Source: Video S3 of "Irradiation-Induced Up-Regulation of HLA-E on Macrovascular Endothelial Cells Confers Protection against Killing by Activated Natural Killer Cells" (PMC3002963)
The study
The authors compare human endothelial cells, primary and immortalized, from large and small vessels, for surface molecules that activate or inhibit natural killer (NK) cells. They test how these cells interact with resting and activated human NK cells, with and without irradiation.

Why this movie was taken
It is one of three films of HMEC, an immortalized human dermal microvascular endothelial line, co-cultured with NK cells. Here the NK cells were activated for about 4 days with the Hsp70 peptide TKD plus low-dose IL-2; another film uses resting NK cells. Irradiation is not mentioned for the films. HMECs were seeded in a culture-insert dish the day before NK cells were added. Single panel, transmitted light, no fluorescent marker described. NK to HMEC ratio 10:1 in the caption (5:1 in the methods). Caption: 20x, 6 h. Methods: one image every 20 s, 1200 images; this file has 471 frames, so time per frame is unsure. The printed clock is hard to read; no scale bar.

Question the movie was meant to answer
How do activated NK cells move and behave relative to the endothelial cells, and what happens to the endothelial cells over time?

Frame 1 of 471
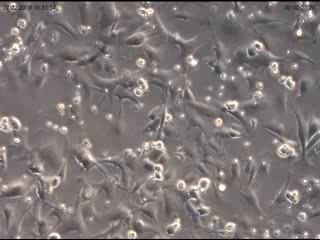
Activated NK cells have been placed on living endothelium and are beginning to sample it. Most HMECs are still attached and alive in appearance: flat, phase-dark, spindle-shaped or branched, they grip the substrate with long processes and leave bare gaps, so the layer is not confluent. The small, round, phase-bright cells scattered over them are probably NK cells, rounded because they adhere weakly. Many already lie against HMEC bodies or processes, and several bright cells ring one dark cell near the centre, though a single frame cannot separate binding from chance settling. The larger bright, round cells are ambiguous: NK clumps, dividing HMECs, or HMECs that are detaching or dying.

In other work, NK cells crawl over a target and weigh activating ligands, such as MICA/B, against inhibitory HLA class I. If activation wins, they stop, form a synapse and release perforin and granzymes; the target then rounds up, blebs or lyses. TKD plus low-dose IL-2 is known to raise CD94 and cytotoxicity, especially against cells displaying membrane Hsp70. The film asks whether NK cells primed this way treat microvascular endothelium as a target, visible as lasting contacts followed by HMEC retraction and loss.

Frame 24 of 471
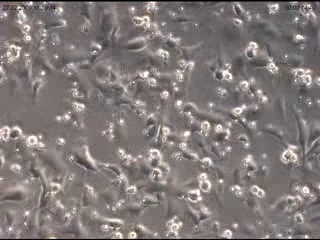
Activated NK cells are engaging the HMECs quickly, and some HMECs are already losing their hold on the substrate. The printed clock advances about 20 s per frame, so this interval lasts only about 7 minutes. Bright round cells gather along HMEC bodies and processes. Right of centre, one elongated HMEC withdraws its pointed end and becomes blunt, while the spread cell just below it is lost and compact, rounded cells occupy its place. Above them, another HMEC contracts into a dark knot with bright cells pressed against it. Near the top, several long processes also disappear.

Retraction this fast, beside contacts, fits NK attack: in other systems perforin and granzymes can damage a target within minutes. Actomyosin contraction without death remains possible, and no lysis is clear yet. The response is uneven, since the spindle-shaped HMECs at the right and several at the lower left stay spread. The rising number of round cells probably combines arriving NK cells with rounded HMECs.

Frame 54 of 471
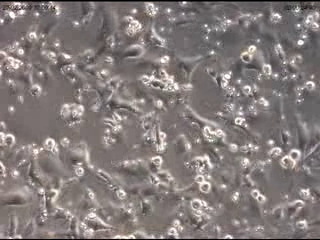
Over the next 10 minutes the NK cells move from scattered contacts to cluster formation, while the HMECs respond unevenly. Above centre, loose round cells converge on one site and pack into a tight aggregate; at left, another dispersed group becomes a compact ball. Activated lymphocytes often cluster through LFA-1 and ICAM-1, so these groups need not all mark attacks, though some probably form on a target.

The contracted dark HMEC right of centre keeps its bright partners throughout, which favours stable conjugates over chance settling. Granular material spreads beside it, possibly blebs or fragments of a dying cell, but its source is unclear. At lower left, a dark, angular HMEC becomes paler and less distinct, consistent with flattening or membrane damage.

The blunt-ended elongated HMEC narrows but stays attached even as two round cells join beneath it, so its earlier retraction was not immediate death. Nearby, a thin HMEC edge bows inward along a bare gap, suggesting a cell under tension between remaining adhesions.

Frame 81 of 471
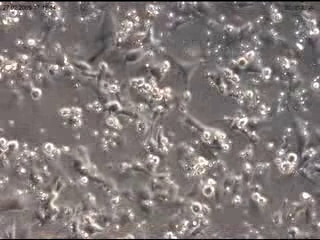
Over these 9 minutes, some NK contacts persist while clusters remodel, and damage to the HMECs stays uneven. The elongated HMEC right of centre keeps a bright pair at its lower end, and a nearby round cell joins them. Its body straightens while a thin, beaded strand still links its other end to the branched HMEC above. This suggests a cell under tension that holds on despite sustained NK contact, so contact alone does not mean rapid killing.

By contrast, the contracted dark HMEC beside the gap loses its distinct outline among bright cells and granules. These may simply cover it; blebbing would look similar, so fragmentation cannot be claimed here. Below, a mixed cluster separates from the round pair beneath it and turns granular. At lower left, a spindle-shaped HMEC also fades.

The ball at left loosens into distinguishable cells and the aggregate above centre spreads, so the earlier tight packing was partly transient, consistent with reversible lymphocyte adhesion. Without a death marker, killing remains an inference.

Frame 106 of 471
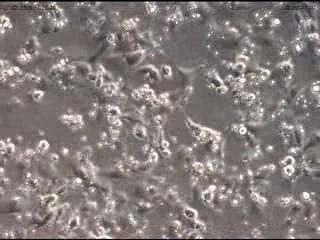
Over these 8 minutes or so, more HMECs contract beside persistent NK contacts. Just left of the branched HMEC, a low, dark cell thickens and rounds into an arched, bright-rimmed body while a round cell stays at its side, as expected when an endothelial cell loses adhesion and its cortex contracts. Near the top, a long dark HMEC loses its broad upper part, leaving a short stub with a round cell against it; retraction is likely, though flattening could look similar. The contracted dark HMEC beside the gap emerges from the granules as a smooth body with a dark core and bright rim, a round cell at its tip, so it is still whole.

The elongated HMEC now yields too: its edge turns bright and its body thickens, while the beaded strand toward the branched cell fades, probably as this tether thins or breaks. Its NK partners lose their crisp outlines in a granular patch, which could be blebbing of the HMEC or closer NK spreading. A delayed response after prolonged contact fits slow or cumulative cytotoxic damage, but death is unproven because it remains attached. At left, the loosened NK cluster tightens again, supporting reversible adhesion.

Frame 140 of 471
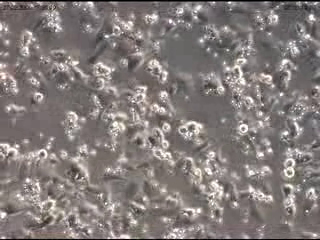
Two HMECs that had held their shape under NK contact now give way within about 11 minutes. The elongated HMEC right of centre first bunches around its granular lower body while keeping its pointed tail. It then pulls the tail in and, by mid-interval, becomes a compact, bright-rimmed cluster with round cells that persists. This sequence fits failing adhesions under continuing cortical contraction, and strengthens the case for delayed injury after prolonged contact. Apoptosis is likely, but HMEC and NK cells cannot be separated inside the cluster.

The branched HMEC above loses the beaded strand that tied it to the elongated cell at about 4-5 minutes. Its lower arm then shortens and the body draws up into a smaller, dark-centred, pale-edged remnant, so breaking this tether seems to let it contract. Image compression softens its outline, but it stays in place. To its left, the arched HMEC finishes rounding and stays packed against its bright partner.

The bare gap therefore widens. Across it, the contracted dark HMEC keeps its core, though bright granules appear along its lower edge late on, possibly early blebs. The dark stub near the top remains attached, so susceptibility or timing still differs between HMECs.

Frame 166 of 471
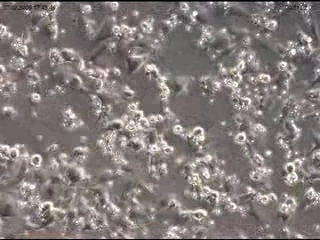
Over about 9 minutes, the NK cells regroup around damaged HMECs rather than staying in fixed pairs, and one HMEC starts to break up. The contracted dark HMEC beside the gap loses its smooth bright rim and solid core and becomes a speckled mass of granules, while its round partner moves aside. This looks like apoptotic blebbing or fragmentation and is the clearest sign of cell death so far, though no marker confirms it.

At the centre, a group above a bright-edged, probably contracting HMEC moves down and merges with round cells already beside it, forming one large aggregate late in the interval. The HMEC becomes a compact, dark-centred body at its margin. This fits active NK migration and mutual adhesion, though dying cells may be included.

The rounded cluster left by the elongated HMEC sheds one round cell, while the rest stays behind. This could be an NK cell disengaging from a spent target, as in serial killing elsewhere (PMC1828617), but its identity and next contact are unknown.

The HMEC stub near the top still grips the substrate by angular, pointed edges, and the branched HMEC's remnant keeps sharp little arms, so both survive beside NK cells under tension.

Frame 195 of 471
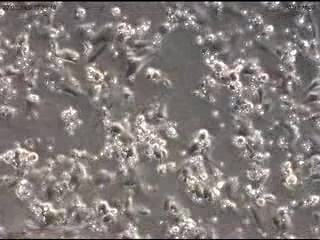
The branched HMEC finally lets go, and the bare gaps on either side of it join. It keeps its dark, angular outline for about 6 minutes, stretched between a chain of round cells and the cells across the gap. Then, within a single 20-second step, its edges vanish and it and most of the chain pack into one bright row. Over the next 80 seconds or so most of that row moves across the gap, about three round-cell diameters, and joins the cells on the far side, leaving a bright pair behind. Long holding followed by such a snap is what elastic recoil would give: adhesions on one side probably failed, and a tether on the other side pulled the rounding cell over with its attached NK cells. Coarse compression blurs the exact step, but the displacement lasts.

Beyond the gap, the granular HMEC dwindles to a thin line of bright granules, as expected if a fragmented cell disperses or is covered. The round cell shed by the elongated HMEC's cluster shifts slightly toward the large aggregate and briefly becomes tapered, like a crawling NK cell, before turning granular. The cluster it left now shows a dark, drawn-out base, so some HMEC material probably still grips the substrate. The stub near the top also holds on, extending the uneven survival.

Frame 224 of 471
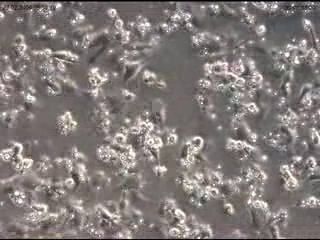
The HMECs keep losing their grip around the large central aggregate, while the NK cells pack together again. Over about 10 minutes, the aggregate's upright chain of round cells shortens and broadens into a dense mass. A dark wedge at its lower edge draws out into a thin strand reaching a small bright group below. This is probably an HMEC process or retraction fibre under tension, though a trailing NK uropod is possible. On the aggregate's left side, the long bright edge of an HMEC shortens and gives way to compact, rounded bodies, consistent with cortical contraction after adhesions fail.

In the cluster left by the elongated HMEC, a bright-rimmed, dark-centred arch broadens slightly in the first 3 minutes, then draws in and closes to a nearly complete ring by mid-interval. That fits a cell rounding up better than a steadily swelling bleb. A bare gap opens between this cluster and the cells beneath, crossed by a dark, slanting process that probably still anchors an HMEC. The dark stub and its angular neighbour near the top remain attached, so survival is still uneven.

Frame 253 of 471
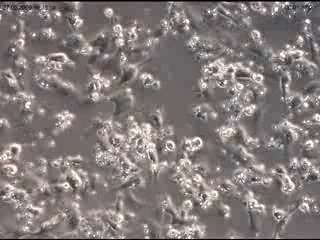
More HMECs contract into thick, bright-rimmed bodies over about 10 minutes. Below the central aggregate, the thin strand broadens by mid-interval into a tapered body with a dark core, still anchored at its tip. This favours an HMEC shortening against its last adhesions, and makes my alternative of an NK uropod less likely. Among the round cells at upper right, another HMEC similarly gathers into a dark, elongated body.

In the cluster left by the elongated HMEC, the bright ring keeps its size and completes its outline, as expected of a rounded cell. The rest of its cluster moves down and joins the cells beneath, closing the gap, and its dark base and slanting process disappear among them.

Above the central aggregate, a smooth, pale body gradually appears; it could be a swelling, damaged HMEC or one spreading. The angular HMEC above it thickens but stays attached, so detachment still lags behind contraction.

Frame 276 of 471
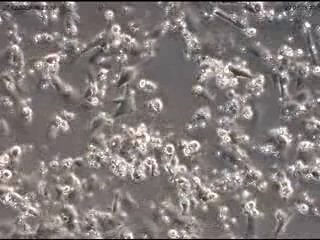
The HMECs around the large aggregate keep shortening over about 8 minutes. The NK-rich aggregate packs into a broad, dense mass. The dark-cored HMEC anchored below it loses its drawn-out tip, though its core still shows at the mass's lower edge. The thin spindle to its left shortens toward the mass and disappears late in the interval, leaving bare substrate, so it was probably drawn in as its last adhesion failed.

At right, beside the narrow gap, a contracted, bright-rimmed HMEC keeps its arched outline for about 4-5 minutes, then withdraws its side process and shrinks to a smaller bright-capped body with granules beneath. Retraction of a last arm explains this without any swelling; the granules could be blebs or overlying cells.

A tapered cell at the aggregate's upper edge moves into the gap and rounds up within about 3 minutes, probably a crawling NK cell. The pale body above the aggregate develops sharp, angular points, so it is probably an attached HMEC under tension, which weakens my swelling reading.

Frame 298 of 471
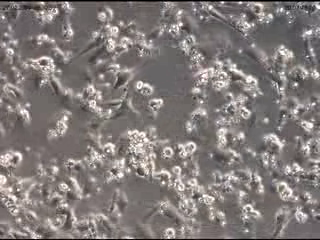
The NK cells partly break up the central aggregate and regroup over about 7 minutes, while nearby HMECs draw in further. The aggregate's broad mass gathers into a dense upright column, leaving looser round cells along its left side. This again fits reversible adhesion between crawling lymphocytes, though dying HMECs may be inside. Above it, the angular HMEC thins into a branched body with long, curved strands, as expected when a contracting cell leaves anchored processes behind; this supports the tension reading.

Left of the narrow gap, the round cells at the dark spindle-shaped HMEC's pointed end spread along its lower side, and by the end less of its body is visible. The NK cells are probably widening their contact with a shrinking target, though they may simply cover it.

Across the gap, the HMEC that withdrew its side process stays compact and bright-capped and does not spread again, so its contraction is sustained. The stub near the top looks narrower but remains attached.

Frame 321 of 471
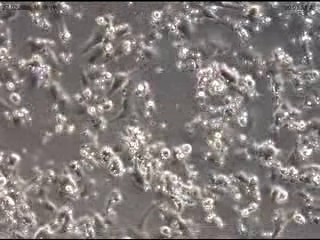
The NK cells regroup again over about 8 minutes, and attached HMECs keep losing their processes. The dense column in the central aggregate loosens below while its top stays packed, uncovering a dark wedge that tapers to the substrate. This is probably an HMEC, perhaps the dark-cored one, still anchored beneath the NK cells that had hidden it. To its left, loose cells gather into a compact, granular oval, either an NK cluster or a rounding HMEC.

Above the aggregate, the branched HMEC loses its horizontal strand late in the interval but keeps a curved one, as when anchored processes fail one at a time under tension. Left of the narrow gap, the dark spindle-shaped HMEC becomes distinct again while its neighbours form a rounded cluster; it had been covered, not shrinking. Across the gap, the contracted HMEC's bright cap turns ragged and its granular base reaches the cells below, consistent with fragmentation or NK cells moving over it.

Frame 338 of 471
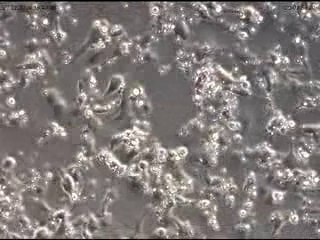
Over about 6 minutes, NK-associated contraction reaches another HMEC across the narrow gap. This branched cell first shortens its arms, then over roughly 2-3 minutes gathers into a compact, granular cluster with round cells. Its lower process withdraws, while a thin, beaded strand still tethers it above and a straight one may do so at the side. The cortex therefore seems to contract faster than the last adhesions fail, as in earlier HMECs; blebbing is likely, but NK cells contribute to the granular outline.

Above the central aggregate, the angular HMEC thickens into a blunt, pear-shaped body, still tapering to an anchor, so it is probably moving from stretching to rounding. A dark HMEC near the top, probably the long-surviving stub, also becomes a smooth oval.

In the aggregate, the top cells spread across a newly visible arched body and the dark wedge loses its clear tip; late release or covering by NK cells could explain this. Left of the gap, the spindle-shaped HMEC thins but stays elongated, so survival remains uneven.

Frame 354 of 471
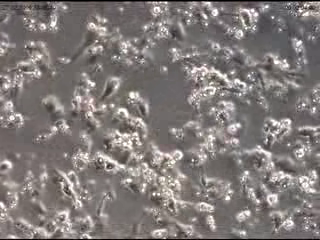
Over about 5 minutes, contracting HMECs give up more of their remaining tethers. Above the central aggregate, the angular HMEC loses the curved strand beneath it by mid-interval and narrows into a teardrop, still fixed by one pointed end. This supports anchored processes failing one at a time under cortical tension. Round cells, probably NK cells, collect where the strands had been.

Across the narrow gap, the newly contracted HMEC no longer shows its beaded upper tether and becomes a larger, lobed cluster on a dark base. Release of the tether followed by blebbing would fit, though added NK cells could also enlarge it.

At the aggregate's upper edge, a pale arch fills out into a granular dome, while the granular oval to its left now shows dark-centred rounded bodies; neither can be assigned confidently to HMEC or NK cells. Several tapered HMECs remain attached at upper and lower left, so the loss is still incomplete.

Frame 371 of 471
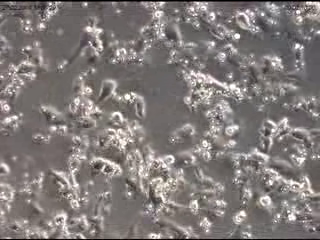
The HMECs around the central aggregate keep hanging on under tension, while NK cells rearrange around them. Over about 6 minutes, the teardrop-shaped HMEC above the aggregate keeps its single pointed anchor and the tapered cell at upper left keeps its long tail, so their last adhesions outlast nearby NK contact.

Across the narrow gap, the compact lobed cluster opens late in the interval into several elongated, angular bodies. These are probably NK cells crawling apart or HMEC processes being uncovered, so I leaned too far toward blebbing as the cause of its enlargement.

At left, an HMEC's smooth, rounded bulge sinks into a lower, angular body; a bleb may have collapsed, or the cell may have flattened again.

Beside the large central gap, the slanting HMEC shows a long, straight edge with round cells massed below, consistent with a taut cortex between anchors. The aggregate's granular dome loosens into smaller cells, again favouring reversible lymphocyte clustering. I see no clear new lysis.

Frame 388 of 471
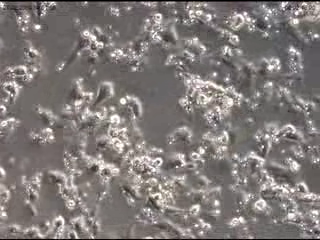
The HMECs on either side of the narrow gap part further over about 6 minutes, as another tether appears to fail. A thin strand bridges the gap below the angular bodies for roughly the first 4 minutes, then disappears, and the bare areas above and below it join. It was probably an HMEC process or retraction fibre under tension, although coarse compression blurs the exact moment of release.

The angular bodies beyond it curl together: some become a granular cluster while one thickens into an arch. Changing shape within minutes fits crawling NK cells, though a contracting HMEC process could do the same. The flat, elongated HMEC they surround stays spread, so being encircled does not mean immediate loss.

Beside the large central gap, the slanting HMEC keeps its taut edge until the last minute or so, when the edge becomes curved and beaded among round cells. Slackening or early blebbing is likely, but NK cells could be covering it. The teardrop-shaped HMEC and the long-tailed cell at upper left remain anchored.

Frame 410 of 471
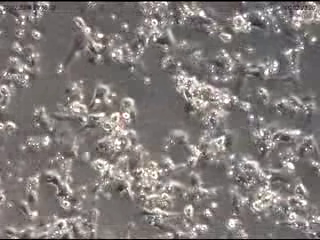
An HMEC beside the large central gap gives up its tail while an NK cell stays with it. Within the first 1-2 minutes of this roughly 7-minute interval, its curved body shortens into a compact oval and the trailing process below disappears. The bright round cell, probably an NK cell, then slides down the oval's inner side without separating. A moving contact that outlasts the retraction suggests continued engagement, though the HMEC does not visibly lyse.

The teardrop-shaped HMEC next to it opens into an arch as round cells collect beneath, yet its dark anchored side remains. The NK cells may be pushing under a partly lifted cell or simply covering it. The long-tailed HMEC at upper left also holds, even as the round cells on its body rearrange.

Across the central gap, the slanting edge looks straight again partway through before turning granular, so my slackening reading was too strong; moving NK cells probably hid it. Beyond the narrow gap, loose bodies gather into a granular dome, either NK clustering or HMEC rounding.

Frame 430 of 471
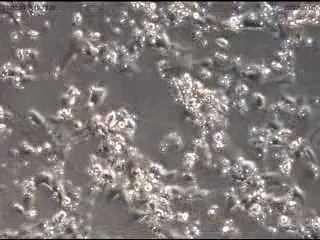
The NK cells consolidate into larger masses, while another long-anchored HMEC thickens without letting go. Left of the large central gap, the teardrop-shaped HMEC keeps its curved, anchored side for about 4 minutes, then within a minute or two fills in as a dark, flat-topped wedge. It still narrows to its lower anchor, where a bright spot now sits, so this is cortical contraction against a surviving adhesion, with no visible lysis. Its oval neighbour briefly becomes pointed, then is lost among round cells packing in, so its fate is hidden.

Across the gap, the NK-rich mass covering the slanting HMEC lengthens toward the cells below, while the ring beneath it opens and strands a small group in the gap, again showing how reversible these contacts are. To the right, the flat, elongated HMEC's dark side process fades early and round cells, probably migrating NK cells, gather there. Its body stays spread, as does the long-tailed HMEC at upper left, so survival remains uneven.

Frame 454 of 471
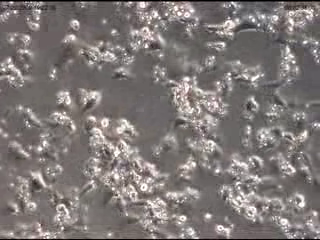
The HMECs keep contracting over about 8 minutes, while the NK cells draw into denser groups. At lower left, a long arched HMEC gives up its curved edge by mid-interval and gathers into a short, dark, pointed body among round cells, as when one anchor fails and the cortex pulls toward the other. At upper left, the long-surviving HMEC's tail fades and loses its crisp outline, so it is probably retracting too, although defocus could contribute.

Left of the central gap, the wedge-shaped HMEC stays tapered to its lower anchor while bright round cells, probably NK cells, move over its body, so close contact still has not freed it.

Across that gap, round cells, probably NK cells, briefly extend sideways from the large mass, then draw back late in the interval, leaving a strip of bare substrate. This again fits motile, reversible adhesion. Beyond the strip, an arched body becomes compact and dark-cored, probably a contracting HMEC, with round cells still attached. I see no clear lysis.

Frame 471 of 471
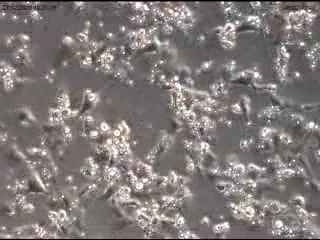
As the film ends, NK cells are still making new contacts and several HMECs still grip the substrate. Over about 6 minutes, the compact, dark-cored HMEC beyond the strip of bare substrate loses most of its round partners and becomes a smooth, elongated body with a thin tail. It had therefore not fully rounded up, as my last note implied; round cells had probably hidden its shape. From mid-interval, the large NK-rich mass extends toward it, and by the last frame a bright cell bridges the strip and touches its side, consistent with directed or chance NK migration.

The tapered HMEC left of the central gap also stays anchored with round cells on its body, and the dark, pointed HMEC at lower left shows a long edge again, either uncovered or re-extended.

Overall, the film shows mobile, reversible NK clustering and HMEC retraction with widening gaps. That fits cytotoxic injury, but survival is uneven and death remains unproven without a viability marker.

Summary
Activated NK cells crawl over HMECs and can kill them if activating signals outweigh inhibitory ones; endothelial cells stay spread only while their adhesions resist cortical tension. The printed counter advances 20 s per frame, so this file covers about 2.6 h, not the captioned 6 h, and it already reads 7 min 20 s at the first frame. The field drifts slowly, so some cells leave it at the lower and left edges.

At the start, most HMECs were flat and attached, with scattered round cells, probably NK cells, on them. Within about 8 minutes some HMECs had retracted beside contacts. By about 46 minutes (frame 140) many had contracted, including one that had held its shape under prolonged contact. Over the next 20 minutes another broke into granules (frames 138-195). At about 1 h the branched HMEC let go within 20 s and was drawn across the gap (frames 184-189). The area of bright, round material nearly doubled in 90 minutes, then levelled off, while the NK cells formed large aggregates that loosened and reformed (conspicuous at frame 276). Later, HMECs lost tethers one by one and bare gaps widened. At the end, NK cells were still making contacts and some HMECs remained anchored.

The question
The movie answers this partly. The NK cells, identified only by shape, move actively, gather on HMECs and regroup; some contacts persist, while most clusters are reversible (frames 54-106, 276-321). The HMECs change from mostly spread (frame 1) to largely contracted or hidden under round cells, with wide gaps (frames 140, 276, 371, 471). Individual losses are clearest in frames 106-140 and 138-195. Some HMECs stay attached to the end.

This fits NK cytotoxicity, but no lysis is unequivocal and there is no viability marker. In the companion 10x films, activated NK cells merge into large dense balls over about 8 h, whereas resting ones stay in small loose groups. Spread HMECs become hard to recognise in both, and a few slender cells remain visible with resting NK cells. Those are single dishes from different days, at low resolution and without HMECs alone, so activation can be linked tentatively to aggregation but not to HMEC loss.

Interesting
1. HMECs contract before they detach, their tethers fail one at a time (frames 118-122, 298-354, 388), and a released cell recoils toward its remaining attachment (frames 184-189). Cortical tension may therefore help remove injured cells. I am fairly sure of the sequence, less of the cause. ROCK or myosin inhibition, applied to HMECs before adding NK cells, with a caspase reporter and membrane-impermeant dye, would separate contraction from death.

2. Neighbouring HMECs differ in fate: one fragments (frames 138-195), while a flat cell stays spread though surrounded (frames 388-430). Survivors might carry more HLA class I, fewer activating ligands or less membrane Hsp70, or simply receive fewer hits. The difference is moderately certain, its explanation a guess. Live surface staining before filming, followed by single-cell tracking and ligand blockade, would test it.

3. NK cells repeatedly build and loosen aggregates around contracted HMECs. This could be chemokine recruitment, LFA-1/ICAM-1 adhesion or trapping by debris; the denser clusters in the activated companion film suggest that activation strengthens adhesion. Clustering is clear; attraction is uncertain. Differently labelled NK cells and HMECs, with LFA-1 or chemokine-receptor blockade and NK-only controls, would distinguish these.

